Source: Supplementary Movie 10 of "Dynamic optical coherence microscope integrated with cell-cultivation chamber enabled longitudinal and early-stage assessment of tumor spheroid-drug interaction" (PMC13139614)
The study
The authors place a small culture chamber (37 °C, 5% CO2) under a label-free DOCT microscope and image living human breast cancer (MCF-7) spheroids repeatedly while they are exposed to doxorubicin, tamoxifen or paclitaxel (PTX) at several concentrations.

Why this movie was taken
It is one of a PTX concentration series with a non-treated control. It shows one spheroid in 0.1 µM PTX, added on day 5 of culture. Both panels are cut-away 3D renderings of the same spheroid, re-centred at each time point. Left: LIV, the size of temporal fluctuations in the OCT signal. Right: OCDS, the speed at which the signal decorrelates. Both report motion of scatterers inside cells: green is high, red is low. The spheroid rests on the flat bottom of a well, which is static. There are 26 frames, 4 h apart, from 0 to 100 h (clock printed); 0 h is 2 h after drug addition. No scale bar; the scanned field is 1 × 1 mm.

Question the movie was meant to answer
Do the spheroid's size, shape and the level and spatial pattern of the two signals change over time at this PTX concentration, and if so where and when?

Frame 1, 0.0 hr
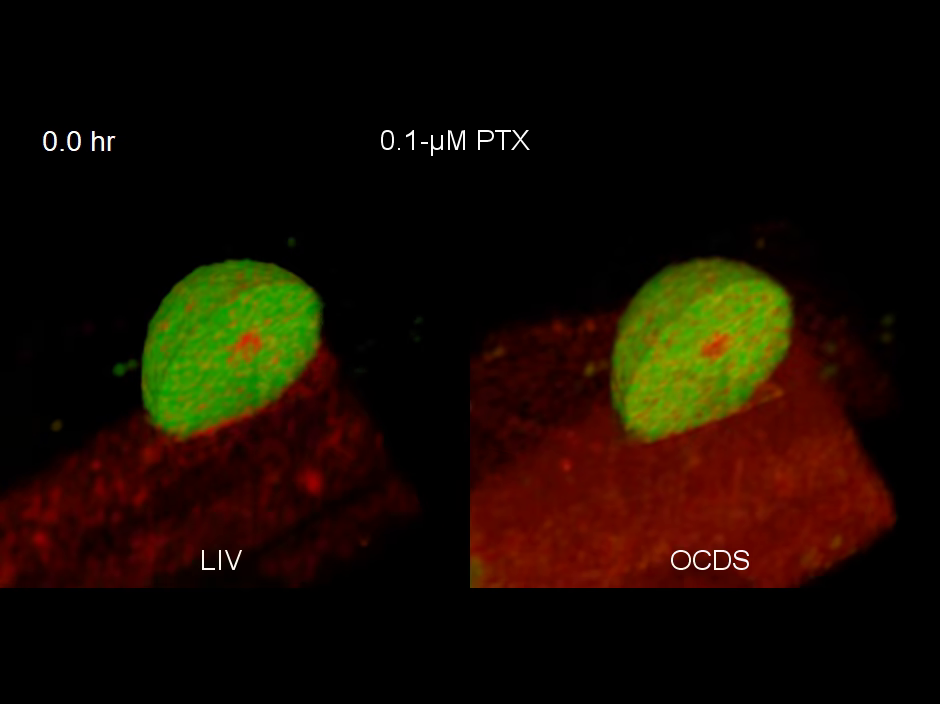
The spheroid is a ball of MCF-7 breast cancer cells held together largely by E-cadherin junctions, as is known for this line. Living cells keep organelles and cytoplasm moving through ATP-dependent motors and cytoskeletal turnover, and LIV and OCDS read that motion without a label. Oxygen and nutrients enter from the medium, so cells at the centre are supplied last.

Paclitaxel binds β-tubulin and stabilises microtubules. In other work it stalls dividing cells in mitosis, after which they die or slip out as multinucleated cells; it can also disturb microtubule-based transport in non-dividing cells. MCF-7 cells lack functional caspase-3, so their death may be slow and atypical. The experiment asks whether 0.1 µM alters growth, cohesion or intracellular motion over four days.

Two hours into exposure, the spheroid still looks active and cohesive: its outline is smooth and domed, and LIV is high through nearly all of the cut face. OCDS is more finely mixed, suggesting that motion speeds vary locally. Both signals drop in one small patch near the centre, where cells are probably poorly supplied, quiescent or dying. This core most likely formed during the five days of culture, since two hours leaves little time for paclitaxel to create it.

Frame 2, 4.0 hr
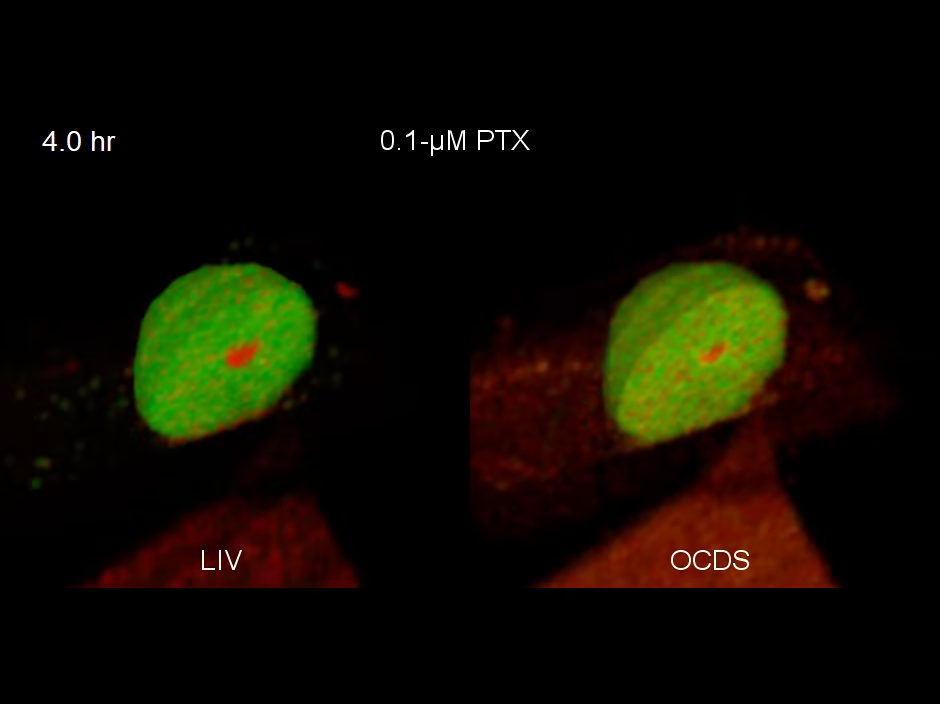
Six hours after paclitaxel was added, the cells keep their internal motion and hold together: the spheroid has about the same size and a smooth outline, with LIV still high across the cut face and OCDS still finely mixed. This argues against rapid, general poisoning. In other cultured cells, paclitaxel can bind microtubules within hours, but mitotic arrest builds up only as cells enter division. MCF-7 cells usually take a day or more per cycle, so few would have been caught yet, and arrested cells would not necessarily lose motion.

The central cells remain the weakest in both signals, but the two signals are already parting: the low-LIV patch is sharper and slightly larger, while the low-OCDS patch has shrunk to about a third of its former area. Core cells may thus be regaining speed before fluctuation size, or a slightly different cut may have met fewer of the slowest ones. Either way, the core is not spreading. The altered well floor reflects the rendering, not detachment of the spheroid.

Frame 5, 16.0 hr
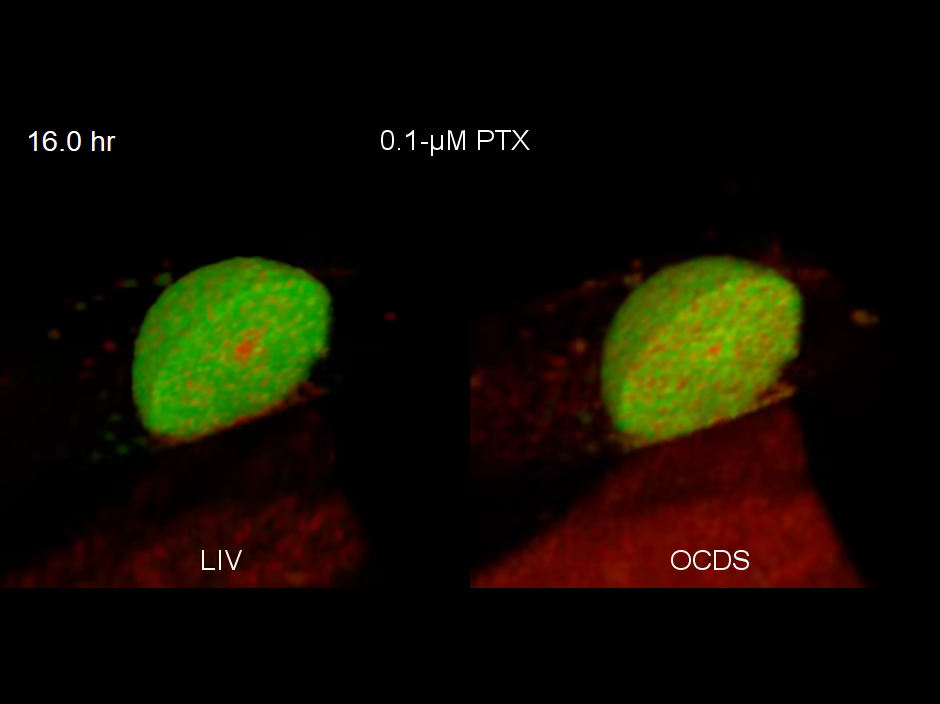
Eighteen hours into exposure, the cells still keep most of their internal motion and cohesion, but that motion is becoming patchier. Small low-signal spots now pepper the cut face, more clearly in OCDS than in LIV, so slowing appears scattered among local groups of cells rather than spreading outward from the core. An untreated spheroid in the same study becomes similarly mottled in OCDS by this hour, so the patchiness need not be a paclitaxel effect; neither signal identifies arrest or death.

The low-motion core has become smaller and more broken up over successive time points, and in OCDS only a trace remains. This weakens the earlier idea of a fixed dead centre; its cells may be quiescent or rearranging, although a shifted cut could contribute.

The spheroid is about a tenth broader than at the start, so there is no sign of shrinkage; continued growth, cell swelling or slight flattening could explain it. A thin, low-motion ledge has become clearer at its foot, probably shed cells or debris settled on the well floor, or cells spreading there.

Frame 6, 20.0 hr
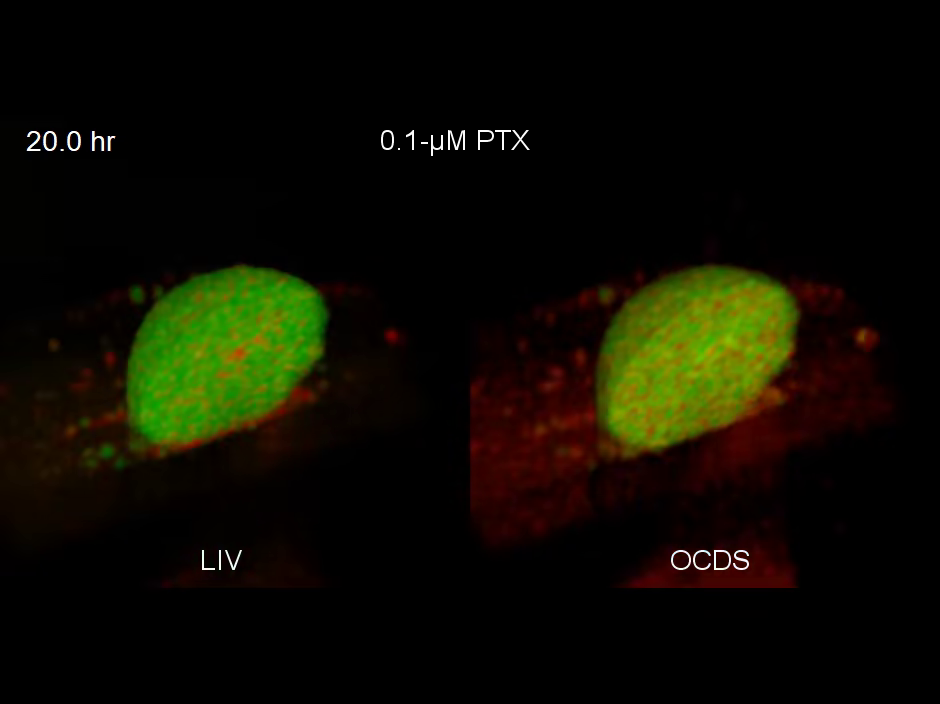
Twenty-two hours into exposure, the cells still sustain internal motion through almost the whole spheroid, and their cohesion holds: the dome stays smooth and about the same size. The scattered slow spots are no denser than four hours ago in either signal, so the patchiness is not building steadily. If paclitaxel is already holding some cells in mitosis, that has not yet produced a broad loss of motion; arrested cells can remain metabolically active.

The central low-motion patch has broken up further in LIV into a few small spots, and in OCDS it no longer stands out from its surroundings. This continues the earlier trend and makes an expanding necrotic core unlikely so far, although the exact cut may still contribute.

The low-motion ledge persists along the foot, with small bodies beside it. These are probably shed cells or fragments; those with high LIV could be living cells or loose debris jiggling in the medium.

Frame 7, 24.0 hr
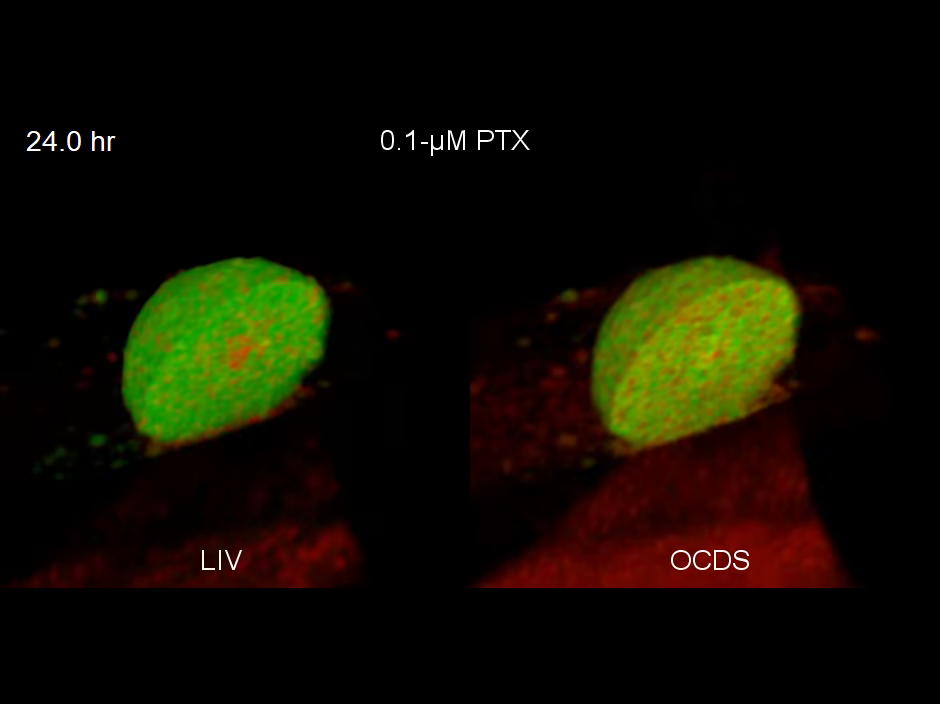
Twenty-six hours into exposure, the cells still sustain internal motion throughout most of the spheroid and remain tightly joined. The dome is only slightly broader than four hours ago, but it has widened at nearly every time point and is now about 15% broader than at the start, so enlargement is more than a shifted cut. The cells are probably still dividing, although swelling or flattening could contribute. By now more cycling cells have probably met the drug in mitosis, yet no broad slowing follows; arrested cells may stay active.

The central low-LIV patch has gathered again into a loose cluster, so its earlier break-up was not a steady recovery and may have reflected the cut. OCDS does not fall there and matches the surrounding cells. Those cells may therefore have weak fluctuations of ordinary speed, which argues against a simple dead core, although noise in weak signal can also raise OCDS.

Small bodies remain around the foot, with no clear burst of shedding.

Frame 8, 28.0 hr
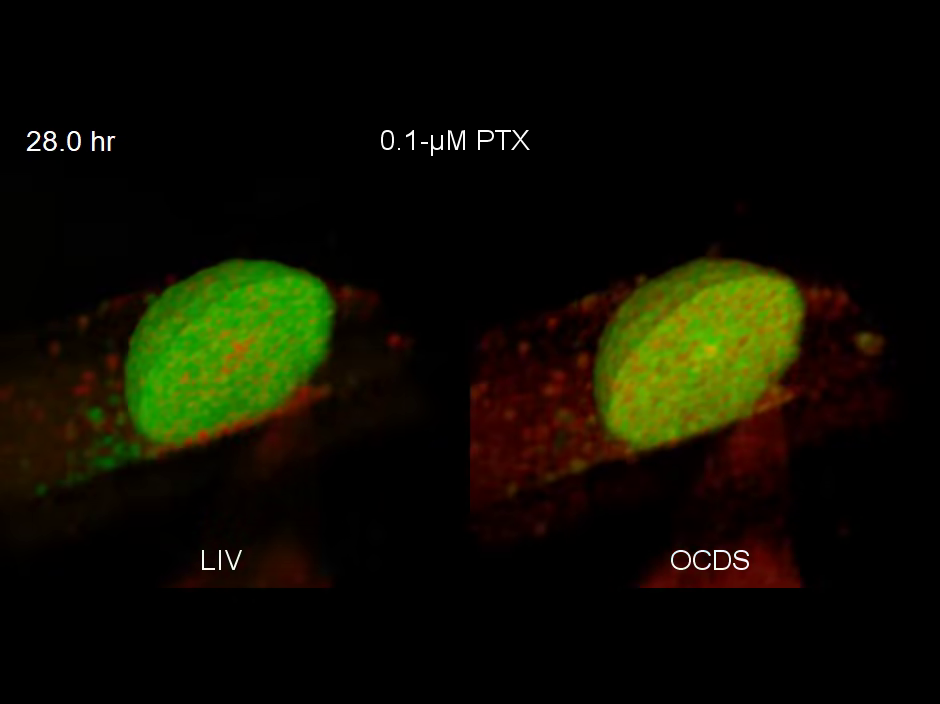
Thirty hours into exposure, the cells still hold together as a smooth dome, with high LIV through most of the cut face and no loss of speed in OCDS. Roughly one MCF-7 cell cycle has passed, so paclitaxel has probably met many of the dividing cells, yet the spheroid is still enlarging gradually, about 16% broader than at the start. Either enough cells still divide or arrested and multinucleated cells are swelling; the outline cannot tell these apart.

The central cells now pair a shallower low-LIV patch with slightly raised OCDS, concentrated in a small spot, where at 24 h OCDS simply matched its surroundings. Small but rapid fluctuations in poorly supplied cells would fit, though the rise is slight and weak signal can inflate OCDS.

More small bodies are visible around the foot, some with high LIV, and the low-LIV ledge looks more continuous. Cells or fragments may be shedding, but more of the surrounding floor is also rendered here, so the increase is not yet secure.

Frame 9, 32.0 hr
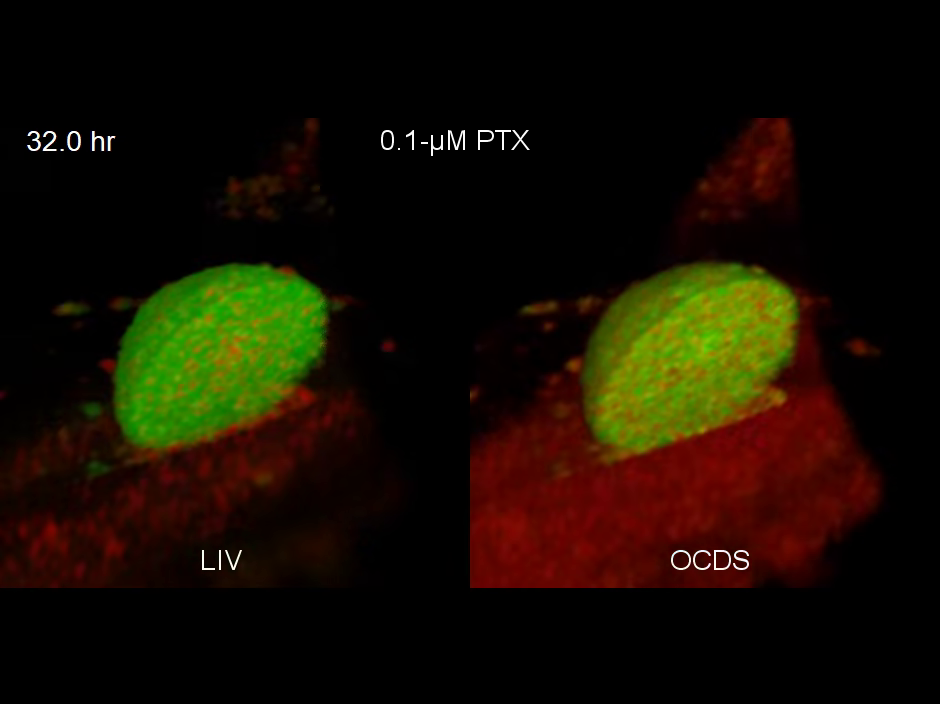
Thirty-four hours into exposure, the cells remain cohesive and mostly active, but weak motion is again scattered among small groups rather than confined to the centre. Low-LIV spots now dot much of the inner cut face, while the outer rim stays more uniformly high. OCDS is also mottled, without a general fall. Cells near the surface, best supplied with oxygen and nutrients, may be sustaining motion better than those inside. Paclitaxel could add to this through scattered mitotic arrest or disturbed transport, but similar patchiness came and went earlier, so one frame does not establish a drug response.

The compact central spot of raised OCDS is gone, although OCDS there is still fairly high; this weakens the idea of a stable, distinct group of fast-moving cells.

The dome is about the same size and smooth. Fewer small bodies surround the foot, so the increase at 28 h does not hold up as progressive shedding; the ledge remains. The larger expanse of static well floor is a rendering difference.

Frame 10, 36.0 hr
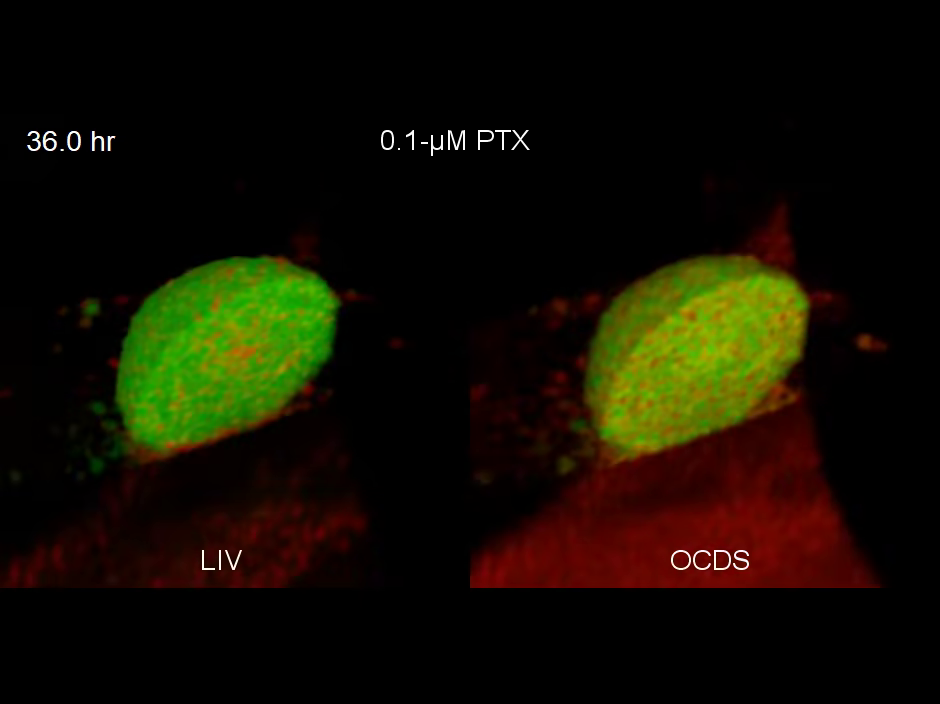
Thirty-eight hours into exposure, the cells remain cohesive and active, with their weakest motion again gathered near the centre. Low-LIV spots cluster there while most of the periphery stays high; OCDS is finely mottled and, at the centre, modestly higher than around it. The wider scatter at 32 h was therefore not the start of a steady decline. Small but rapid central fluctuations fit poorly supplied or quiescent living cells better than an expanding dead core, although weak signal can inflate OCDS.

The spheroid is still enlarging: its dome is now almost a quarter broader than at the start and its outline encloses about a third more area. A shifted cut cannot easily produce so steady a rise. Continued division, or swelling of cells that paclitaxel has arrested or made multinucleated, could explain it.

More small bodies lie beside one side of the foot, several with high LIV. Less of the floor is rendered there than at 32 h, so extra floor cannot explain them this time. They may be loosely attached or shed cells, or drifting debris; their numbers have fluctuated, so sustained shedding is still unproven.

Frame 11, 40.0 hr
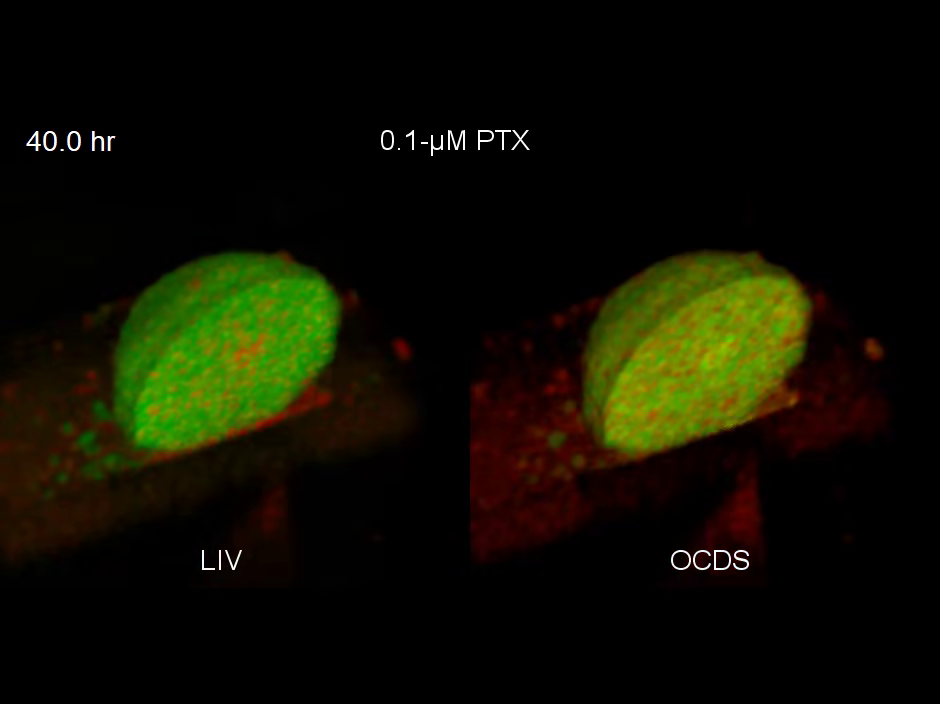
Forty-two hours into exposure, the cells still hold together and keep their internal motion: the dome is smooth, slightly larger than four hours ago, and LIV stays high outside the centre. Paclitaxel has therefore caused no visible collapse, even though many cycling cells have probably tried to divide by now. Arrested or multinucleated survivors could remain this active, as could cells that are not dividing.

The central cells keep their low LIV, but the raised OCDS seen there at 36 h has faded to about the level of their surroundings. Weak fluctuations thus persist while speed varies, as expected if the core holds poorly supplied but living cells; a small shift of the cut could also change which cells are sampled. The core has not spread.

High-LIV bodies beside the foot are easier to see, but the floor around them is rendered more brightly, so faster shedding is not shown. The low-LIV ledge also persists; its somewhat higher OCDS at the outer end suggests loose cells or debris rather than bare, static floor.

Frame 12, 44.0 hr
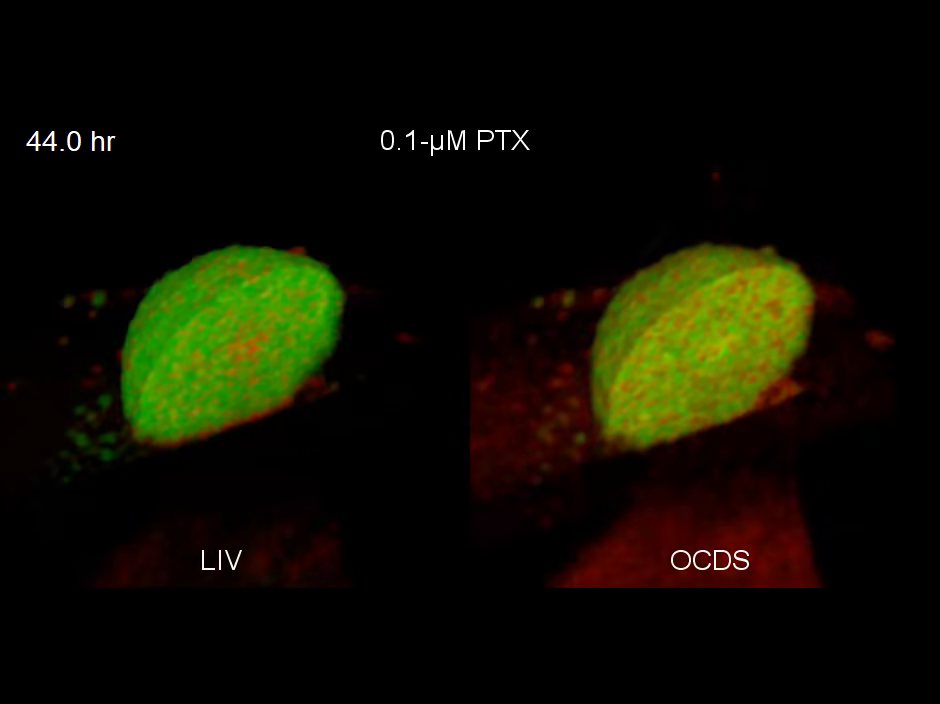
Forty-six hours into exposure, the cells still hold together and keep most of their internal motion, but slow spots have gradually become commoner across the cut face. Low-OCDS spots now occupy over a quarter of it outside the core, compared with less than a tenth in the first hours, while LIV there has fallen only slightly. Many small groups of cells may be slowing as the spheroid enlarges and supply worsens. Paclitaxel-disturbed transport could contribute, but an untreated spheroid shows a similar rise by this time, so the drug is not needed to explain it.

The dome has kept the size it reached by 40 h, nearly a quarter broader than at the start. Its surface cells carry no more low-LIV spots than four hours ago, and any bumps in the outline are slight, so loosening of outer cells is not shown.

The central cells keep low LIV, with OCDS at or slightly above its surroundings, without spreading.

Small high-LIV bodies look more separate beside the foot. Some shedding is plausible, but less background floor there also makes them easier to see.

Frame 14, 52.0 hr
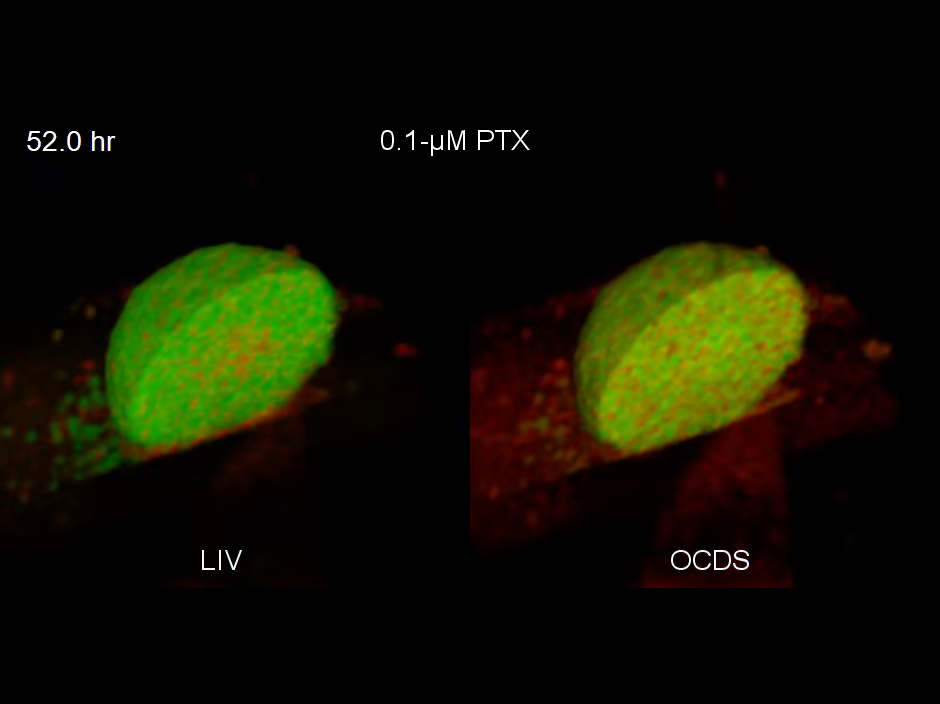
Fifty-four hours into exposure, the cells still hold together and keep up their internal motion, with LIV high around the periphery and no further fall in OCDS. The spheroid has become slightly broader and taller over the last two time points and is now about a quarter broader than at the start. The latest step is small enough to include a shifted cut, but the accumulated enlargement is real; division, or swelling of arrested or multinucleated cells, could supply it.

The central cells remain weakest in LIV, as a loose scatter, while their OCDS differs little from the surroundings. The core's state still fluctuates rather than advancing toward death.

The uncut surface is mostly high in LIV and the outline regular, so the outer cells show no lasting loss of motion or cohesion.

High-LIV bodies crowd more densely against one side of the foot, although the floor is also more visible there. Outer cells may be shedding while still alive, though loose debris jiggling in the medium could look the same.

